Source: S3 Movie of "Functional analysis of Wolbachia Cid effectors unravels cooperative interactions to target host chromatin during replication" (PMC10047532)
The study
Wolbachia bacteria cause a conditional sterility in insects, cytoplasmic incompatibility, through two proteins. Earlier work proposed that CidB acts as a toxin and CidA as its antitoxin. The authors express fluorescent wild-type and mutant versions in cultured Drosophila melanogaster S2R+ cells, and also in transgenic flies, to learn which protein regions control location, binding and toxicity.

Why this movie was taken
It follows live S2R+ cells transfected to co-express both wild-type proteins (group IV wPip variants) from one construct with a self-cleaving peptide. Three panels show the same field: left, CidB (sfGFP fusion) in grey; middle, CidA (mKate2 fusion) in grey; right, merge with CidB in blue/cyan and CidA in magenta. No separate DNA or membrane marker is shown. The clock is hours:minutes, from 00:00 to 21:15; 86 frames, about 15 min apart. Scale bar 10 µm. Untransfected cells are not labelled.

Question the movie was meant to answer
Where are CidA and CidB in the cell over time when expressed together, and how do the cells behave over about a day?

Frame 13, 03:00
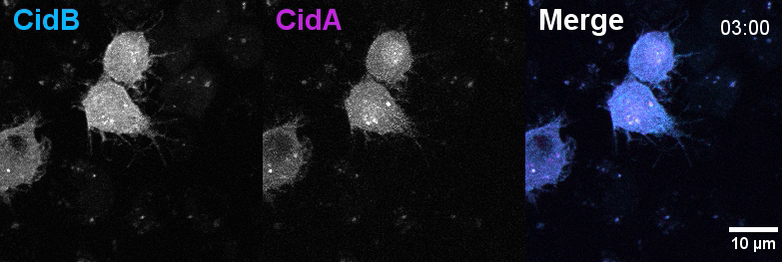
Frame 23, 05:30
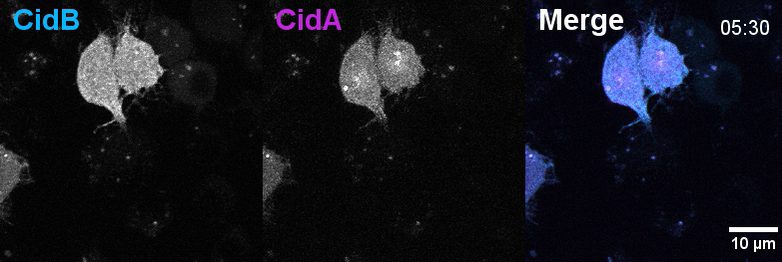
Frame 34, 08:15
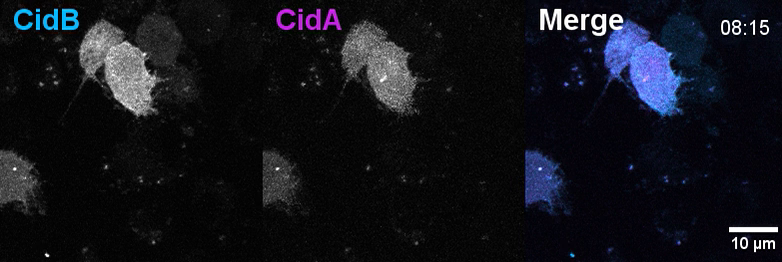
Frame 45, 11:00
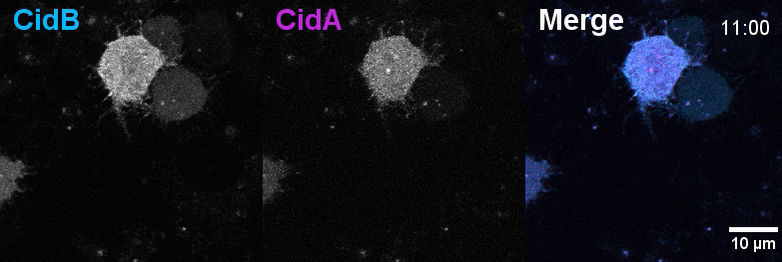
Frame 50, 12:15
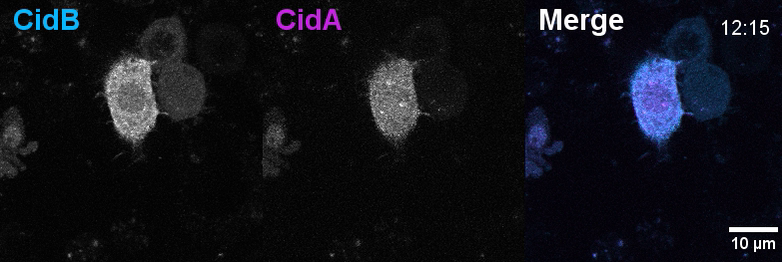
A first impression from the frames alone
After mitosis CidB leaves the nucleus only over most of interphase, with an early plateau and then a slow fall. Seen: earlier readings put central CidB near the cytoplasmic level until about 05:30, then about 0.85 at 08:15, about 0.8 by 10:00, 0.7 at 15:30 and 0.5-0.6 at 19:45. Known: proteins trapped when the nuclear envelope reforms are usually exported faster if an export signal is exposed, and Drosophila S2-type cells generally have a short G1 and a long G2. Inference: the plateau may be S-phase retention of CidB on replicating chromatin, followed by release in G2. Alternatives are a slow leak of trapped CidB-CidA complex, or dilution by newly made CidA-bound CidB that never enters the nucleus. Overlying cytoplasm inflates the nuclear value, especially while cells are round, so the curve is only semi-quantitative.

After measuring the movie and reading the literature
Wolbachia toxin fades slowly from nuclei through interphase
In the one fly-cell nucleus that could be followed between two divisions, the Wolbachia toxin CidB trapped at mitosis fell quickly relative to the cytoplasm for about two hours and then slowly until the next division, as the paper itself says, and the suggested early plateau was not supported.

What cannot be settled comes first. The movie has no envelope, DNA or S-phase marker, no z-stack and no export block, so neither the S-phase idea nor export versus dilution can be tested. The full interphase is seen in one nucleus only.

When the cell divides, CidA and CidB coat the chromosomes and both daughter nuclei begin interphase full of them. In the brighter daughter, CidB relative to cytoplasm falls from above 2 at 01:30 (saturated) to 1.45 at 02:00, about 1.03 around 05:00, 0.86 at 09:00-11:00, 0.69 at 15:00-17:00 and 0.57 just before the next mitosis. The early fall is seen in 2 of 2 daughters, with one point against the trend in the sister; the late fall in 1 of 1. The mother's nucleus had 0.19 before its division.

The slow fall is therefore confirmed, and the early plateau is not supported. From 03:00 an exponential fits better than plateau-then-fall, and a simulated plateau to 05:30 would have been detected 96% of the time over the full span, though only 63% of the time with data to 12:00. Against this, 03:30-05:30 on its own has no clear slope, nor has 12:00-15:00. A brief pause remains possible. CidA has no clear early slope.

The first reader's refuter was that the decline might track thickness. After 09:00 the link with time remains strong when rim sharpness (-0.94) or cell area (-0.86) is held fixed. Area is only a proxy for thickness, and one neighbour's ratio differs between two frames (0.74, 0.44), so individual values are inexact.

Does CidB leave, or is it diluted? I first read the pool as conserved. A haze test removed that: total nuclear CidB after 09:00 changes by +5.0 to -2.8 %/h for a round nucleus and +1.7 to -6.0 for a flat one, as assumed haze goes from 0 to 50%. Apparent nuclear size also follows cell spreading. Dilution stays a possibility, not a finding.

The paper already shows this cell in Fig 2C and says the effectors are slowly, incompletely exported from 1:30 to 19:15. I opened all other figures and supplements; none has a time curve. Trapping of a chromosome-bound protein by the reforming nucleus is known in kind for an NFAT5 fragment, and CidA's block of CidB-importin binding fits poor re-entry. What is left as new is a time course from one cell. Z-stacks with an envelope marker, with and without an export inhibitor, would decide the cause.

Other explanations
1. S-phase retention then G2 release: about 7%. It needs a lag in CidB; none was supported (power 96% over the full span), but a ~2 h flat spell is not excluded and no S-phase marker exists. EdU data show normal S phase with CidA-CidB, which is neutral.
2. Export as main driver of the slow phase (the paper's wording): about 50%. For: with 35-50% haze or a flat nucleus, total nuclear CidB falls; with rounding frames included (12:00-20:00) even 20% haze gives -2.1 %/h on r^2. Against: totals do not fall with low haze on r^3. No export block.
3. Dilution by nuclear growth and by new cytoplasmic complex: about 30%. For: apparent radius rises; cytoplasmic CidB rises 126 to 152 between 02:15 and 07:30 while nuclear falls 159 to 143. Against: apparent radius follows cell area (rho 0.83) and its time trend drops to 0.57 given area (0.18 when 12:00-20:00 is used), so it may be spreading rather than growth; radius falls from 17.3 to 14.9 px at rounding.
4. Focus/flattening as main cause: about 13%. For: one undivided neighbour reads 0.74 and 0.44 in two frames. Against: partial correlations above; crosses 1.
5. Saturation: affects mainly 01:30. Bleaching: should not change a same-channel ratio much (inference).

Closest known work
Nearest: PMC10047532 (source, opened) reports the same slow loss in the same cell. Left as new: only the numbers, the fast-then-slow shape, and weak support for a plateau in CidA rather than CidB.
PMC2737149 (opened, passages): an NFAT5 DNA-binding fragment stays on mitotic DNA and is nuclear afterwards; the authors hypothesise and test trapping by the reforming envelope, and export resets NFAT5. Same kind of mechanism; no matching slow time course seen in passages read.
PMC6881146 (opened, passages): CidB binds karyopherin-alpha, lost when CidA binds; no post-mitotic course seen.
PMC10868858 (opened, keyword search, no match).
PMC9128985, PMC4373099: search openings only.

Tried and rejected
CidB plateau/hinge: not supported. My earlier 'no net loss from the nucleus' reading: withdrawn as a finding, because haze of 35-50% or a flat nucleus reverses it. Disc fit of nuclear size before frame 37 hit its 21 px limit, so sizes and totals for 02:15-09:00 were discarded. Half-level outlines at 10:00-12:00 are ragged and biased small, which inflated the growth figures of 3.8 %/h radius and 6.3 %/h total; the disc fit gives 2.7 %/h radius. Neighbours as controls: cropped or too dim for a full curve. Sister after about 05:30: overlapped, unreliable.

